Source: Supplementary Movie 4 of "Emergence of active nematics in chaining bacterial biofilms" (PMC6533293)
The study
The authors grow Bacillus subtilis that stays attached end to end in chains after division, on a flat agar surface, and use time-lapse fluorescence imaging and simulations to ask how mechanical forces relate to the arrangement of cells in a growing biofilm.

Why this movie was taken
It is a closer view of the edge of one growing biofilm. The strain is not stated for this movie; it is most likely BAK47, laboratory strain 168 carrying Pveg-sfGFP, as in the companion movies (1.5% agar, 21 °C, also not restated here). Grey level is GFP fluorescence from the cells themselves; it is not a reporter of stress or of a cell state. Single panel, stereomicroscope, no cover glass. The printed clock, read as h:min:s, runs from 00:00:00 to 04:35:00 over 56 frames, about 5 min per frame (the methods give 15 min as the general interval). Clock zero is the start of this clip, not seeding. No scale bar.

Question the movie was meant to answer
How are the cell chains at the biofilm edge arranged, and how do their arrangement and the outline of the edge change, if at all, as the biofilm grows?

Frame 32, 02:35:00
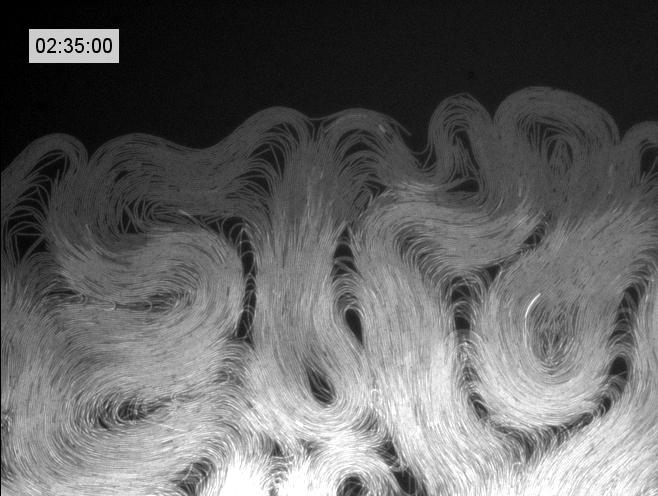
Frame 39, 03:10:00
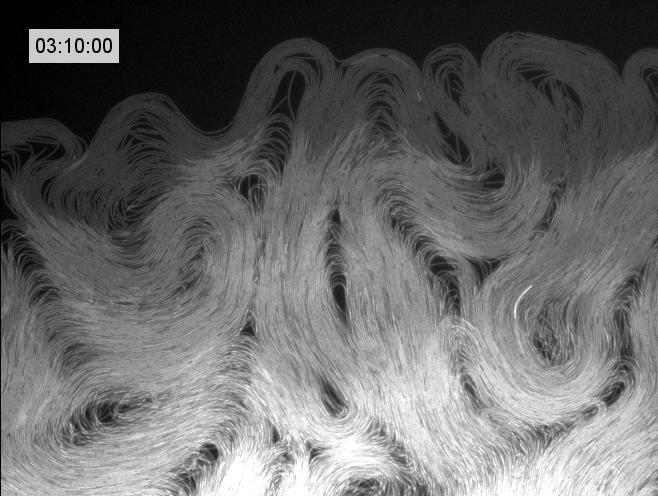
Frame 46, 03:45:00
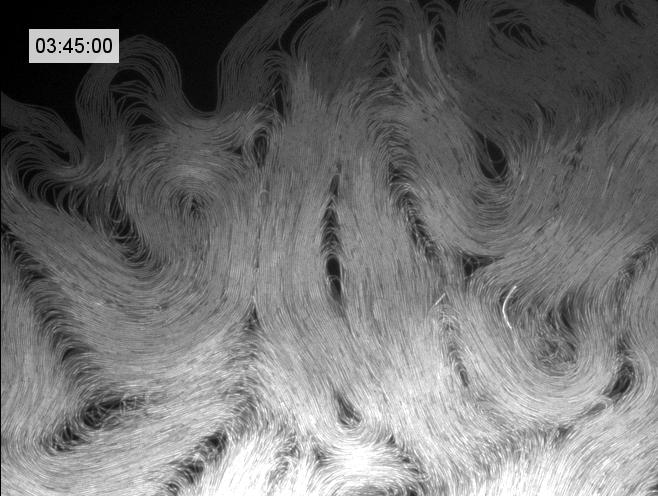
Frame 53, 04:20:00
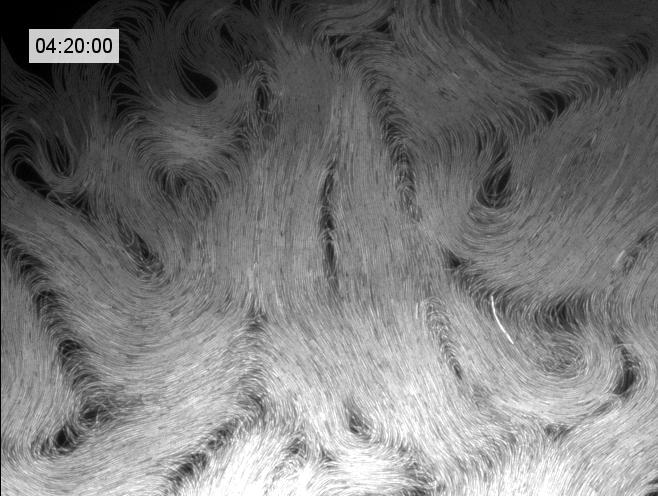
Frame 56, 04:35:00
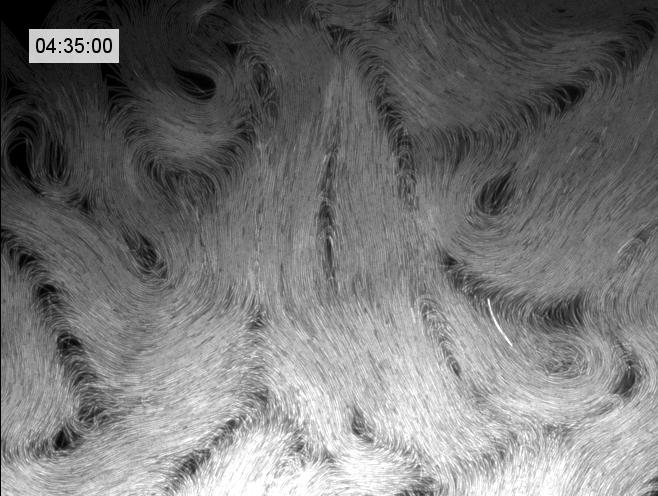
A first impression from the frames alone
Hairpin-capped pockets travel head-first in opposite directions while a neighbouring three-sided pocket barely moves. Seen: chains wrap the teardrop in a U with its rounded head facing inward, and the teardrop moves inward. Chains cap the oval pocket with a hairpin facing outward, and it moves outward. The triangular pocket, where three bundles meet, starts at about the oval's height but shifts far less; by eye the teardrop moves roughly three times as far as the triangle. Established: in extensile active nematics, +1/2 defects move toward their rounded head and -1/2 defects do not self-propel. Inference: the pockets may be empty defect cores and the growing chains may behave like an extensile nematic even after incorporation into the interior. Opposite motion within one field excludes uniform drift alone. It does not exclude growth of the bundle between the two hairpins simply pushing them apart.

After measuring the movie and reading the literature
Round-headed pockets in bacterial mats move head-first
In one movie of a growing mat of bacterial chains, 19 of 21 bends wrapped around a gap or seam moved toward their rounded side faster than the material around them, while three-sided junctions moved less relative to theirs; the source paper already reports the main contrast.

A biofilm of chained B. subtilis spreads as folded bundles. Where a bundle bends into a U a dark pocket can open inside the bend; where three bundles meet the pocket is three-sided. The first reader claimed that U-capped pockets move toward their rounded end while a neighbouring three-sided one hardly moves.

What counts against it comes first. The oval is not one hole: voids merge near frame 40 and the director field stops registering it after frame 37. The slow triangle is not typical: in the image, the two defect charges do not differ detectably in speed (5.69 vs 4.95 px/frame, p = 0.32). Of six inward-headed +1/2 tracks only three moved net inward, four relative to surroundings. Flow-relative motion was tested in one movie.

The pixels nevertheless agree for the named pockets. Between frames 29 and 56 the teardrop moved about 64 px inward and rightward, the oval about 93 px outward, the triangle 16-23 px. No frames repeat.

I then ran the check the reader asked for. Winding number gives the teardrop and oval +1/2 and the triangle -1/2. All 21 tracked +1/2 defects moved head-first, 19 of 21 after subtracting the mean velocity of material 30-60 px away, and 18/21, 18/19 and 15/16 with three other rings. Away from defects the equivalent flow signal is 0.31 against 1.71 px/frame at +1/2 cores. Relative to surroundings +1/2 defects are faster than -1/2 (2.90 vs 1.53, p = 0.0006). In frames 17-23 the teardrop moved 2.9 px/frame inward while material 40-70 px away moved 3.0 outward.

At the core, material moves with the defect, so the reader's refuter is met at the smallest scale only; theory expects a +1/2 to ride its own flow. The cause is untested. A growing bundle pushing the two hairpins apart is not excluded and is probably the mechanism: the heads separate with a mean e-fold of 165 min against 150 min for GFP growth, but the rate varies from 118 to 280 min.

Movies 2 and 3 give head-first counts of 34/45 and 78/96, but inward-headed tracks are inconclusive (7/10, 17/32), and Movie 3 shows no speed contrast.

The paper already states and plots the finding: motile +1/2, stationary -1/2, pushing by side chains, propagation directions and inward collisions. What I did not find there is motion measured against local material. The observation is real and the interpretation sound for this movie, but chiefly a restatement of the source.

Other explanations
(1) Growth of the bundle between the two hairpins pushes them apart. By inspection the same S-shaped bundle wraps both heads, and their separation rate is of the order of the growth rate, though not constant. Not excluded; I regard it as the microscopic form of the extensile account (the paper says growing side chains push the defect). About 75% as mechanism, untested. 
(2) Uniform drift or outward flow alone. Against: teardrop moves inward through outward-moving surroundings; 19/21 tracks head-first after ring subtraction. For: explains most lab-frame motion of outward-headed defects and the weak inward-headed results in Movies 2-3. Under 3% as a full explanation. 
(3) Pocket carried by local material. Met at the core (defect minus core flow only +0.54 +/- 0.24, 15/21), not met at 20-90 px. The first reader's refuter depends on scale. 
(4) Void merging or segmentation shift. Real for the oval after frame 40; cannot give the teardrop's path or the director-based tracks. About 10% of the effect, a guess. 
(5) Passive bending release or attraction of +1/2 to -1/2. Could contribute to the oval's loss after frame 37; not separately tested. About 15%.

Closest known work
Nearest: PMC6533293 (opened; the source). Same system and same claim, with speeds by charge and trajectories. Left as new: subtraction of local material flow, head-direction counts, and the lack of a lab-frame speed contrast in Movie 4 (p = 0.32) against its four-fold one. 
PMC8791053 (opened passages): theory that a +1/2 rides its own flow and a -1/2 does not self-propel, with substrate friction; no growing chains. 
PMC6180060 (opened passages): growing E. coli colony as active nematic, defect trajectories with polarity and outward bias; not chaining. 
PMC8963879 (opened passages): inward bacterial growth; focus on +1 asters. 
PMC11135144 (opened passages): swarming bacteria, self-propelling +1/2; motile cells.

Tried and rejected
Stage-drift correction from agar texture and dust: signal too weak. First seeds for oval and triangle missed by the sheet header; corrected in a check. Drift or outward flow as full explanation: rejected. Precise growth-rate match: rejected, piecewise e-fold 118-280 min. My earlier statement that three-sided gaps mostly go where surrounding material goes: narrowed, because the triangle itself lags its surroundings. My earlier idea that 'stationary' describes the slow centre: dropped, since -1/2 defects deeper than 100 px still move at 4.62 px/frame. Inward-headed repetition in Movies 2 and 3: not established. Searches for chained B. subtilis defects or voids at +1/2 cores returned only the source as directly relevant.

